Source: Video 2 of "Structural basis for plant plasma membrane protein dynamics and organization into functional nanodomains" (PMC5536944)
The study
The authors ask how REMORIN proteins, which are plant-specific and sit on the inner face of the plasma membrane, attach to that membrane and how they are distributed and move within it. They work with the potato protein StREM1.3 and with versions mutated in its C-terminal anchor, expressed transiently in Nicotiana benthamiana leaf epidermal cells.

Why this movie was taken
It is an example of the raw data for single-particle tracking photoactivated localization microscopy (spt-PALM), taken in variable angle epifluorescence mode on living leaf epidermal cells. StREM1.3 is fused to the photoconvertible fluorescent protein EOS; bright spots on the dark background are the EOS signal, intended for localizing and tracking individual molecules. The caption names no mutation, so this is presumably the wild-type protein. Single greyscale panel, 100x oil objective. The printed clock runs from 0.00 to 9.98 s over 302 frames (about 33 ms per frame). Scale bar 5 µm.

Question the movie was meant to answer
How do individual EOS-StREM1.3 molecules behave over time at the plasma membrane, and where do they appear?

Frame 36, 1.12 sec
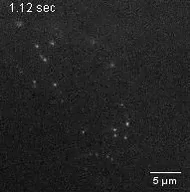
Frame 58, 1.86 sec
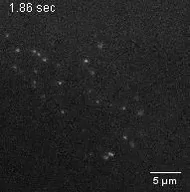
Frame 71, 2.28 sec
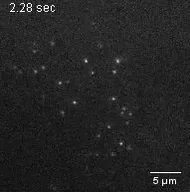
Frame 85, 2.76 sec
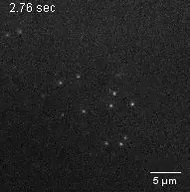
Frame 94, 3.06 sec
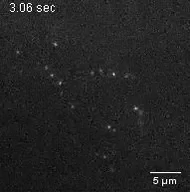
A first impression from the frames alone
A persistent curved chain of dim remorin addresses, unlike the rows that dissolve. Seen: about six dim positions keep relighting from roughly 1.1 to 10 s. Four lie along a shallow arc about 3.7 µm long, in varying combinations at 1.08, 2.22, 4.26, 4.82, 5.38, 5.96, 7.12, 8.82, 9.38 and 9.98 s. Two more just above (one from about 4.5 to 9.1 s, one from about 6.8 s on) extend it to roughly 6 µm. The notes treated this as a patch. The rows at 3.06, 5.02 and 7.28 s were brief alignments, whereas here the geometry itself recurs. Inference: remorin could be held along a stable boundary such as a cell edge, a wall-linked line, membrane contact sites or a plasmodesmal field. Established: StREM1.3 has also been reported at plasmodesmata. Constant dimness also allows a deeper membrane strip or autofluorescent wall. If the chain is not remorin, it would inflate the immobile fraction.

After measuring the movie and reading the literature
Dim remorin chain marks the visible patch's edge
A curved row of faint spots that keep relighting in one plant-cell movie is real, but it lies at the lower edge of the sharply visible membrane patch, other spots along that side are just as faint and long-lit, and the alignment is not clearly better than chance.

What cannot be tested comes first: no EOS-free leaf, free-EOS control, wall or plasmodesma marker or second cell is available, and the only other video is a simulation. Everything below is one cell.

Remorin barely moves, so an EOS-tagged molecule, or a nanodomain holding several, should flash repeatedly at one address. All six reported addresses do. Four lie on a shallow 3.6 µm arc, in focus, without drift. They switch in steps, and three of four return to baseline. That fits EOS and not steady autofluorescence or bad pixels.

Other parts of the description fail. Two addresses are lit by frame 3, and two are brighter early on. The four do not light together more than expected, 23% against 28% of frames, though one pair is weakly correlated. Six arc tests with tolerances not taken from this row give p from 0.05 to 0.15, uncorrected; arcs exceed the null every time, so a weak real alignment remains possible.

What distinguishes the row is its place. Seventeen sharp addresses lie in the band above it; two broader ones lie below. The paper draws its surface view as a slice through the top of a domed cell, and its pictures show bounded patches. The row is therefore best read as the lower margin of such a patch, although an outline drawn without it closes 5-13 pixels further in. Nor is it special there: mean bursts last 22.7 frames at its 10 addresses and 18.7 at 26 others on the lower-left rim (p=0.27), against 9.1 at 106 interior addresses. The upper-right rim resembles the interior.

Why that side stays lit longer is untested. Weaker excitation would make molecules dim and long-lived. In favour, integrated signal per address does not differ significantly, and bursts lengthen where background is lower; uneven illumination changes on-times elsewhere. Against, 41 interior addresses equally dim are short-lived (mean 8.1 frames), and brightness itself does not predict duration. I put this mechanism at about 45%.

The nearest paper is the source itself: confined molecules and nanodomains, but no row or edge effect in the passages and figures examined, whose tracking crops show no cell outline. A pit field is unlikely, since YFP-REM1.3 is not enriched there in healthy cells. A wall-bound line is not excluded. What remains is a caution: in this movie one side gives longer bursts, so a minimum-track-length filter could over-weight it. Whether that shifts published mobility was not tested.

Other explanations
1. Longer residence or different photophysics along the whole lower-left side, cause unknown, about 20%. For: dim interior addresses are not long-lived (0.0002); chain integrated signal tends higher (p=0.10). Against: integrated signal not significantly different; background proxy explains some of it. Overlaps with the mechanism question, not with the rim position.
2. Remorin held on a real line at this row (wall contact, cell edge, microtubule, membrane contact), about 10%. For: fixed geometry, high occupancy, low quadratic residual, more arcs than null in all 6 tests. Against: p 0.05-0.15 uncorrected, no joint lighting, 26 other rim addresses alike. No marker imaged.
3. Plasmodesmal pit field, about 4%. For: the paper says StREM1.3 locates to plasmodesmata. Against: YFP-REM1.3 not enriched at pit fields in healthy N. benthamiana.
4. Autofluorescent wall, about 2%. Against: steps to baseline at 3 of 4 and PSF-sized spots. No EOS-free leaf, so not formally excluded.
5. Hot pixels or compression, under 1%. Against: PSF width, sub-pixel scatter, intermittent light.
Not separable: one blinking EOS or several molecules sharing a nanodomain. D is dark for about 100 frames against a median mEOS3.2 off-time of 3 frames elsewhere, which mildly favours several, but settings differ.

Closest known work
Nearest, PMC5536944 (opened): same protein and movie; confined molecules, static nanodomains. Left as new: only that this movie's lower-left side has dimmer, longer-lit addresses, including this row.
PMC7536177 (opened): single mEOS3.2 is detected about 6.5 times with about 3 gaps and gives apparent clusters; lower power lengthened on-time for PS-CFP2 and PA-JF549. Differs: isolated molecules on bilayers, other settings; that power result is not for mEOS3.2.
PMC8144377 (opened): Gaussian illumination changes blinking and ON-time across a field. Differs: AF647 in COS-7 cells.
PMC6258466 (opened): EOS-REM1.3 spt-PALM VAEM, no pit-field enrichment in healthy cells; no row described in passages read.
PMC3219692 (opened): VAEM illumination depth varies in plant cells; other proteins.
PMC12707063 (opened): plant sptPALM review, cites this study.
PMC8750215 (not opened, abstract): remorin 6.6 stable in the membrane with myosin VIII tail; possible precedent for line-bound remorin, different protein.

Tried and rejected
Duplicate frames: none. Drift: 0.13 px or less. Fixed-pixel artefact: rejected. Row lighting as a unit: rejected overall. Detection loss as cause of long bursts: rejected by halving interior signal. All-round rim effect: rejected, upper-right rim equals interior (p=0.82). My own simple 'dim means long' account: weakened by brightness-matched interior addresses and by rho -0.07 for tracks; local brightness per burst had given rho -0.29, and integrated signal also fell slightly with it, rho -0.13, p=0.006, which equal photon budgets would not predict. Burst-level tests reuse addresses, so per-address tests replaced them. First arc test used a tolerance from the chain; repeated without that. Outline including the chain was circular. Top-20 occupancy at the rim: 11 of 20, p=0.052. File may be subsampled (302 frames, 0.02 s clock values), so durations are in file frames (inference).

